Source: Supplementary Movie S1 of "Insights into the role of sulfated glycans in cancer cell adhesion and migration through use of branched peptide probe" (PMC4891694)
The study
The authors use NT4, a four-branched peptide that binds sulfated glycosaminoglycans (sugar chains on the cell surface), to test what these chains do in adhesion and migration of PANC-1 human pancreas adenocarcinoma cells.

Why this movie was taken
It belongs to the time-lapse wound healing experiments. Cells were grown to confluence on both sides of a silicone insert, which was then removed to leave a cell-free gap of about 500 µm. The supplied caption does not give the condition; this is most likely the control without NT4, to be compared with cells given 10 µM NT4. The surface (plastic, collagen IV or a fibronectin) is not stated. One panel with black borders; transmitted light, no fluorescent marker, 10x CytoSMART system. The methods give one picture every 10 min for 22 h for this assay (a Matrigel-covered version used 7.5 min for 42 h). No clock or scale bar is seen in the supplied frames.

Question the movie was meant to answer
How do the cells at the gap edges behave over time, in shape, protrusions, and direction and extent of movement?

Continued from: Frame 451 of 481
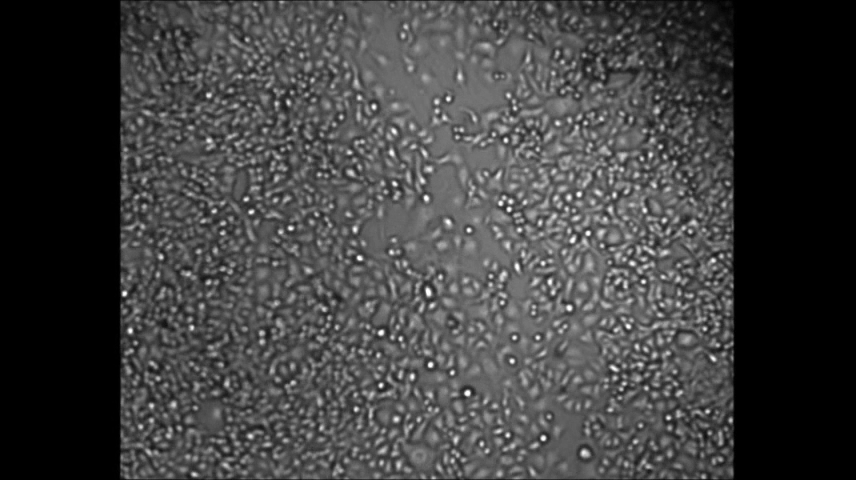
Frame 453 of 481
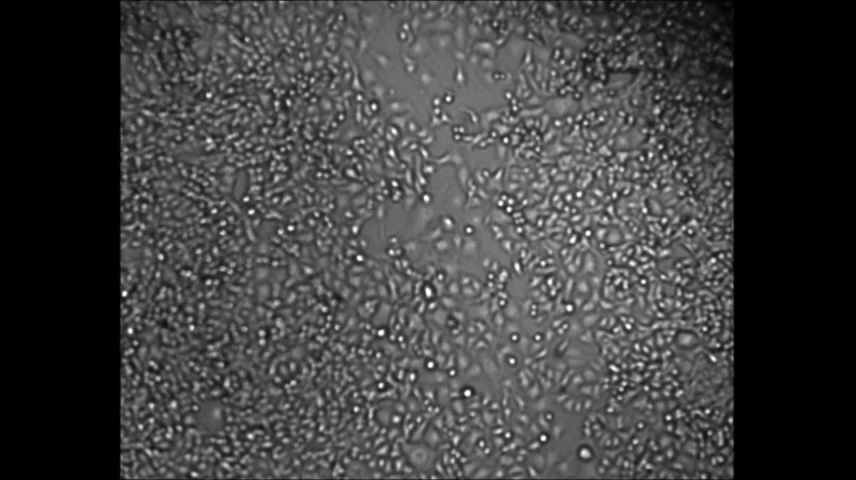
The PANC-1 cells show no visible change: the shuffled bridge, the open pockets beside it and the packed cells deep in both sheets all keep their shapes and neighbours. Crawling, rounded and crowded cells are equally still, so this is most likely another held picture, and it says nothing about migration speed or contact inhibition.

The probable divisions also stay untested. The two adjoining bodies on the right sheet's side of the lower gap have not separated or flattened, and the large bright round cells, including the one beside the former pair in the lower mid-gap, are still single. Respreading of the pair as two cells, or a split of a round cell in place, would favour proliferation; a round cell that simply re-extends would point to temporary retraction.

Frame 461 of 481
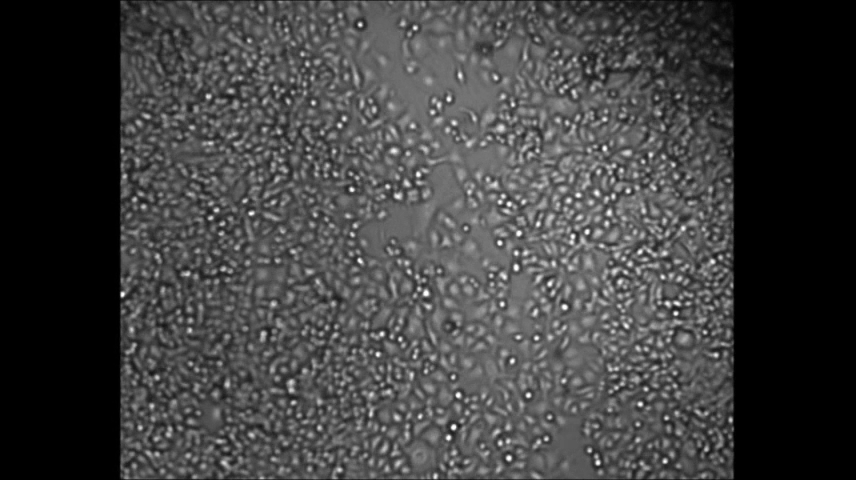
The PANC-1 cells keep rounding, probably dividing and rearranging, and this is filling the sheets faster than it closes the gap. The oval patch inside the left sheet has nearly closed, whereas the main pockets between the fronts remain open and the bridge survives only as a loose chain of compact cells. Along the left margin beside the bridge, spindle cells gave way to a row of short, bright ones, suggesting that actomyosin retraction is cancelling some of the forward reach.

The test left open in the lower gap is answered in favour of division: the large round cell there, single for two pictures, has been replaced in place by two smaller adjoining bodies. The evidence elsewhere is weaker. The round cell by the lower bare pocket gave way to a short chain of small bodies, too many for one division unless neighbours joined. The bright cell in the lower mid-gap is probably the same one, still round and slightly displaced, with small cells beside it. In the upper gap, an adjoining pair gave way to one elongated body, perhaps through overlap or one cell leaving, so a pair alone does not prove division.

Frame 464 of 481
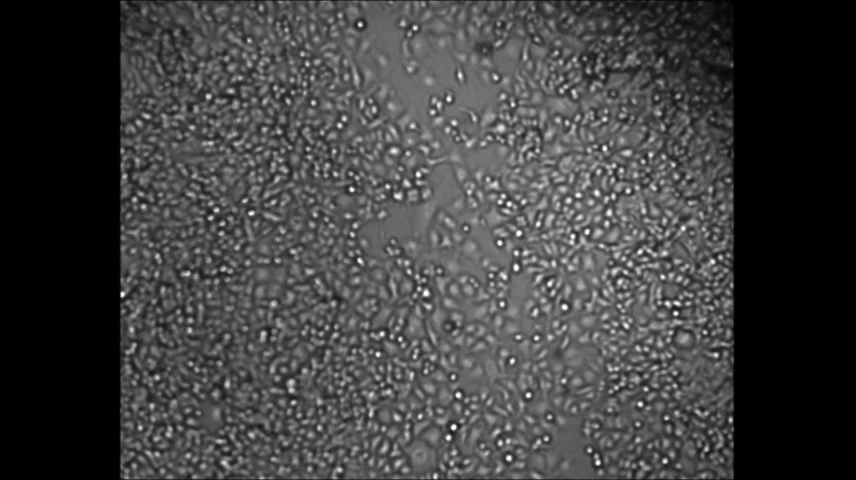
The PANC-1 cells show no visible change: the loose chain of compact cells bridging the fronts, the open pockets beside it and the crowded cells deep in both sheets all keep their shapes and neighbours. Thin arms at the margins, bright rounded cells and packed interior cells are equally still, so this is most likely another held picture and says nothing about migration speed or contact inhibition.

The balance between retraction and advance along the left margin, where short, bright cells replaced spindles, therefore remains unresolved. If those cells had only retracted, they should extend new protrusions in later pictures. The small groups that replaced single round cells are also unchanged, so division and gathering of neighbours cannot yet be told apart.

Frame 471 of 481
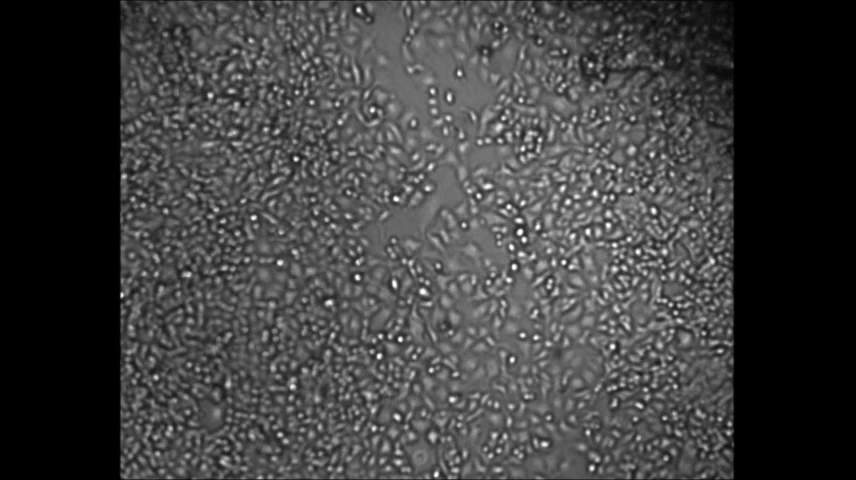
The PANC-1 cells have moved again, and the clearest gain is in the lower gap, where flat cells now cover much of the upper part of the bare pocket. Several large, bright rounded cells there are no longer in place, leaving spread or smaller bodies. They probably respread after division or temporary retraction, helping turn cell number into cover. This qualifies my earlier view that filling the sheets was outpacing gap closure: locally, the two now coincide.

Along the left margin beside the bridge, the short bright cells gave way to a slanting row of elongated ones, as expected if some had only retracted and were extending again. Elsewhere, rounding continues: a pointed cell in the upper gap became compact, and bright round cells now form a chain along the mid-gap right margin. Lamellar spreading and actomyosin-driven retraction or mitotic rounding therefore coexist, and the pockets around the bridge stay open.

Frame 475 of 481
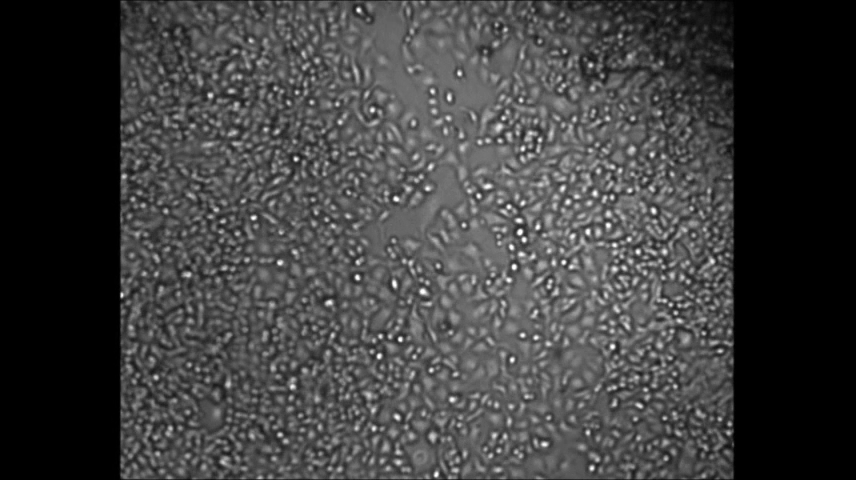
The PANC-1 cells show no visible change: the flat cells over the lower gap, the slanting row of elongated cells along the left margin and the chain of bright round cells at the mid-gap right margin all keep their shapes and neighbours. Packed cells deep in both sheets are just as still, so this is most likely another held picture and not a pause in crawling or division.

The recent gain in cover therefore remains a single observation. If the flat cells have firm adhesions, they should stay spread in the next new picture; if they were only between bouts of retraction, some should round up and reopen bare substrate, as earlier scouts did. The chain of round cells is likewise unresolved between mitotic rounding and temporary retraction, and the pockets around the bridge are still open.

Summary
PANC-1 cells close the gap by crawling as loosely attached individuals while also dividing. Protrusions, presumably actin-driven, grip the substrate, actomyosin probably pulls the body forward, and sticky rears release late; sulfated glycans may support this adhesion, but nothing here shows them. The movie holds 46 distinct pictures, each kept for ten or twelve frames. If they span the stated 22 h evenly, each is about half an hour, but no clock confirms it.

At frame 1, compact and spread cells bordered an almost empty gap. By frame 75, the gap was nearly a third narrower, very roughly 20 µm per hour at each edge on that guess. Through frames 137–231, elongated and branched scouts left the margins, extending long, transient arms; cover in mid-gap reached about half while individual scouts shifted and some rounded up and became pairs. By frame 293 the sheets were fuller and the lower gap was filling fastest. By frames 357–419, margins and mid-gap groups had joined, and a loose bridge divided the remaining space into pockets. From frames 423–475, cells still rounded, respread and rearranged; flat cells covered much of the lower gap, but pockets remained around the bridge. Bare area ended more than 90% lower than at the start: the gap was largely filled, not completely closed.

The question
The movie answers this well for shape and extent, partly for direction. Edge cells changed from compact or angular shapes (frame 1) to spindle, star-shaped and branched scouts with fans and long arms (frames 137–231, clearest at 169). Both margins had a net bias into the gap, but individual paths were probably weakly persistent: scouts turned along the gap, retracted or rejoined neighbours. Advance was uneven: the upper right front moved first while the lower right front stalled (frames 75–137), yet the lower gap ended better covered. Large steps between pictures prevent reliable single-cell tracks. The companion Movie S2, with the same picture schedule, still has about half its gap width and few scouts at the end, which fits this movie being the control, but neither caption states the condition. Other work reports that NT4 slows PANC-1 gap closure and shortens single-cell paths (PMC11750806).

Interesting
1. Division accompanies closure. Isolated gap cells contracted, became single round bodies, and were replaced by adjoining pairs (frames 137–159, 169–221, 283–315); one sequence ended with two flat cells (frames 241–293). Countable bright bodies rose by about two thirds over the movie, roughly matching the growth in occupied area, so the sheets expanded without thinning. I am confident that division occurs, less so of its share, because cells can also enter from outside the field and the count is only a proxy. Proliferation could therefore confound gap area as a migration measure. A nuclear marker with tracking, or closure with and without a mitotic blocker, would test it.

2. Long, near-parallel threads were drawn out along the gap (frames 201–231) with their far tips fixed as the bodies moved off, and were gone by 253. This points to tails or retraction fibres and strong rear adhesion, which may limit persistence. I am fairly confident of the behaviour, less so of the structure's identity. Live actin and paxillin imaging, on different matrices and with or without NT4, could test this.

3. Cells repeatedly gathered as round groups and then dispersed, as in the right-sheet rosette (tight near frame 159, loose by 169). This could reflect reversible loss of spreading or weak cell-cell adhesion rather than mitosis alone; PANC-1 cells have less E- and N-cadherin at a wound front (PMC11750806). I am moderately confident of the regrouping, less so of its cause. Membrane and E-cadherin labels with a mitotic marker, imaged every 1–2 min, could separate these.

